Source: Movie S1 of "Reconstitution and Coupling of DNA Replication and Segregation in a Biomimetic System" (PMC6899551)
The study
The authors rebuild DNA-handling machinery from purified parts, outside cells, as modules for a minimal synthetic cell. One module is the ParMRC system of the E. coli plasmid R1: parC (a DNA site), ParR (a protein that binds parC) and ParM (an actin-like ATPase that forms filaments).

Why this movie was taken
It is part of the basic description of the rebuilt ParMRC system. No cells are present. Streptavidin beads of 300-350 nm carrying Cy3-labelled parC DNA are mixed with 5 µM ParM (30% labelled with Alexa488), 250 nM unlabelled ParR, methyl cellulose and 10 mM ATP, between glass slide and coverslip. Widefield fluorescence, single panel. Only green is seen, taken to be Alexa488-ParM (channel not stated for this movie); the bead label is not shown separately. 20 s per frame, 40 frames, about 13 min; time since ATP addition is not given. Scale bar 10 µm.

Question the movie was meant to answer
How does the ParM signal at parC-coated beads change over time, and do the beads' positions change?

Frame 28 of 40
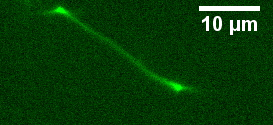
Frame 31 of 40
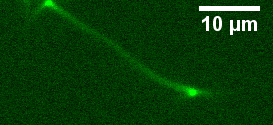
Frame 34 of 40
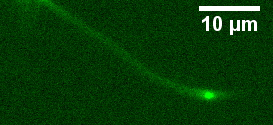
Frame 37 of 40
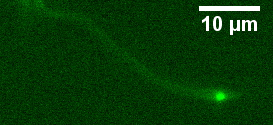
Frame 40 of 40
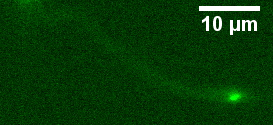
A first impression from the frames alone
The focus regains speed just as its link becomes loose and bent, so it may push on its local tail rather than on the other bead. Seen: the focus slows around frames 36-37 as the kink forms. It then speeds up by frame 40, when the link is a broad, barely traceable band. Inference: a bipolar strut needs a stiff link to carry force from one bead to the other, so speeding up is unexpected when the link looks least stiff. The tail near the focus may be held by drag or entanglement in methyl cellulose, so growth at the bead can push against it alone, somewhat like an actin comet. The second bead would then matter for starting and stabilising the bundle more than for later force. Flow, relaxation of the stored bend, or a link that is merely out of focus could also explain it.

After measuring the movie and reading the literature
Pushed bead regains speed after its link kinks
In one movie, a bright focus driven by bacterial ParM filaments slows for about three frames as its far link kinks and then returns to its earlier speed, which does not by itself show what it pushes against.

The tests that would decide what the focus pushes against (a laser cut, flow tracers, a mark on the link, sight of the far bead) cannot be run on this movie. What follows concerns one event in one spindle.

The motion is real. The visible focus slows from 0.82-0.89 µm per frame to 0.51 at frame 37 and returns to 0.91 at frame 40, by three agreeing methods. The link near the hidden end shifts by about a micrometre meanwhile. But the focus only regains its speed of frames 28-35 (mean 0.90). It was as slow in frames 21-26 (mean 0.59), when the link was straight and bright, so the dip is within its own range.

While both foci were visible their speeds were anticorrelated over 15 steps (r = -0.87) and the sum was steadier than independent ends would give. This shows that one focus can slow without total growth slowing. It does not settle the late dip: the relation comes from frames 17-26 and is absent in frames 27-31 (r = 0.24, n = 5). I also tested whether the kink absorbed the missing length. It did not in view: visible contour growth dipped at frame 37 too. Growth may have slowed, or length may have passed beyond the frame edge.

The loose look is weak evidence of softness. Behind the focus, width rises from 0.7 to 1.9 µm while integrated signal stays similar, as defocus or splay would give. At fixed places signal does fall.

One result favours the reader's idea. In frames 28-38 the link behind the visible focus lies within 0.07-0.18 µm rms of the bead's past path, while the hidden side shifts. This is sideways holding. Lengthwise holding is untested, because a bundle sliding along its track would look the same. In Movie S2, the one link I measured bowed up to 1.9 µm off its bead's old positions while that bead kept moving, so path-following did not repeat, though motion on a bent link did. Simple drag on a long rod could provide the reaction (inference).

Fig 2F appears to show this spindle but stops before the kink; Fig S4 shows curved links as a still; Figs 4 and 5 show no such sequence. Older bead papers could not be opened. The observation stands, its cause is open, and its interest is low.

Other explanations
1) The focus pushes on a locally held tail (about 25%, overlaps with drag anchoring). For: in frames 28-38 the visible-end link lies on the bead's past path (rms 0.07-0.18 µm, against 0.7-2.0 µm from the chord), while the hidden side leaves its bead's path by 0.24-0.66 µm rms. In frame 39 the visible value rises to 0.27. Against: this is sideways holding only; sliding along the track looks identical. In the one S2 link measured it did not repeat: the link lay up to 1.9 µm off the bead's old positions. Fixed-place signal falls, so the tail is not simply left behind unchanged.
2) A real short slowing of growth, then recovery (about 15%). For: visible contour growth also dips at frame 37. Cause unknown.
3) Release of stored bend (about 5%). For: timing. Against: only baseline speed is regained.
4) Flow or stage drift (about 5%). Against: the neighbour structure stays near x = 27-31 px in frames 31-40 and moves about 2 px, not about 8, in frames 19-28. Weak control: faint, and cut by the frame edge; the 2 px shift is in the drift direction.
Defocus or splay is the likely reason for the loose look; the two cannot be separated.

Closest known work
PMC6899551 (opened): nearest; same movie, reports elongation and shows curved links. Left over: the late dip and recovery and the path-following, in one spindle.
PMC11164925 (opened, passages): parC-beads separated by ParM in solution and vesicles; no bent-link speed change in the passages read.
PMC3794156 (opened, passages): restates the antiparallel bipolar spindle, pairing stabilises; no bead mechanics in the passages read.
PMC3281059 and PMC4657045 (search openings only): actin-propelled beads; microtubule buckling on an elastic medium. Analogues.
Garner 2007, Campbell & Mullins 2007 and Gayathri 2012 could not be opened, so novelty against them is unchecked.

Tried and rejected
My earlier claim that the kink takes up the missing length: gated contour growth did not show it, withdrawn. Trade-off as a lasting property: absent in frames 27-31, n = 5, narrowed. Stage drift: disfavoured by a weak control. Tracking error: three methods agree. Signal loss as the cause of broadening: not in the bead frame. Kymograph for sliding markers: no trackable texture. S2 trace failed at frames 14-15 and was discarded.

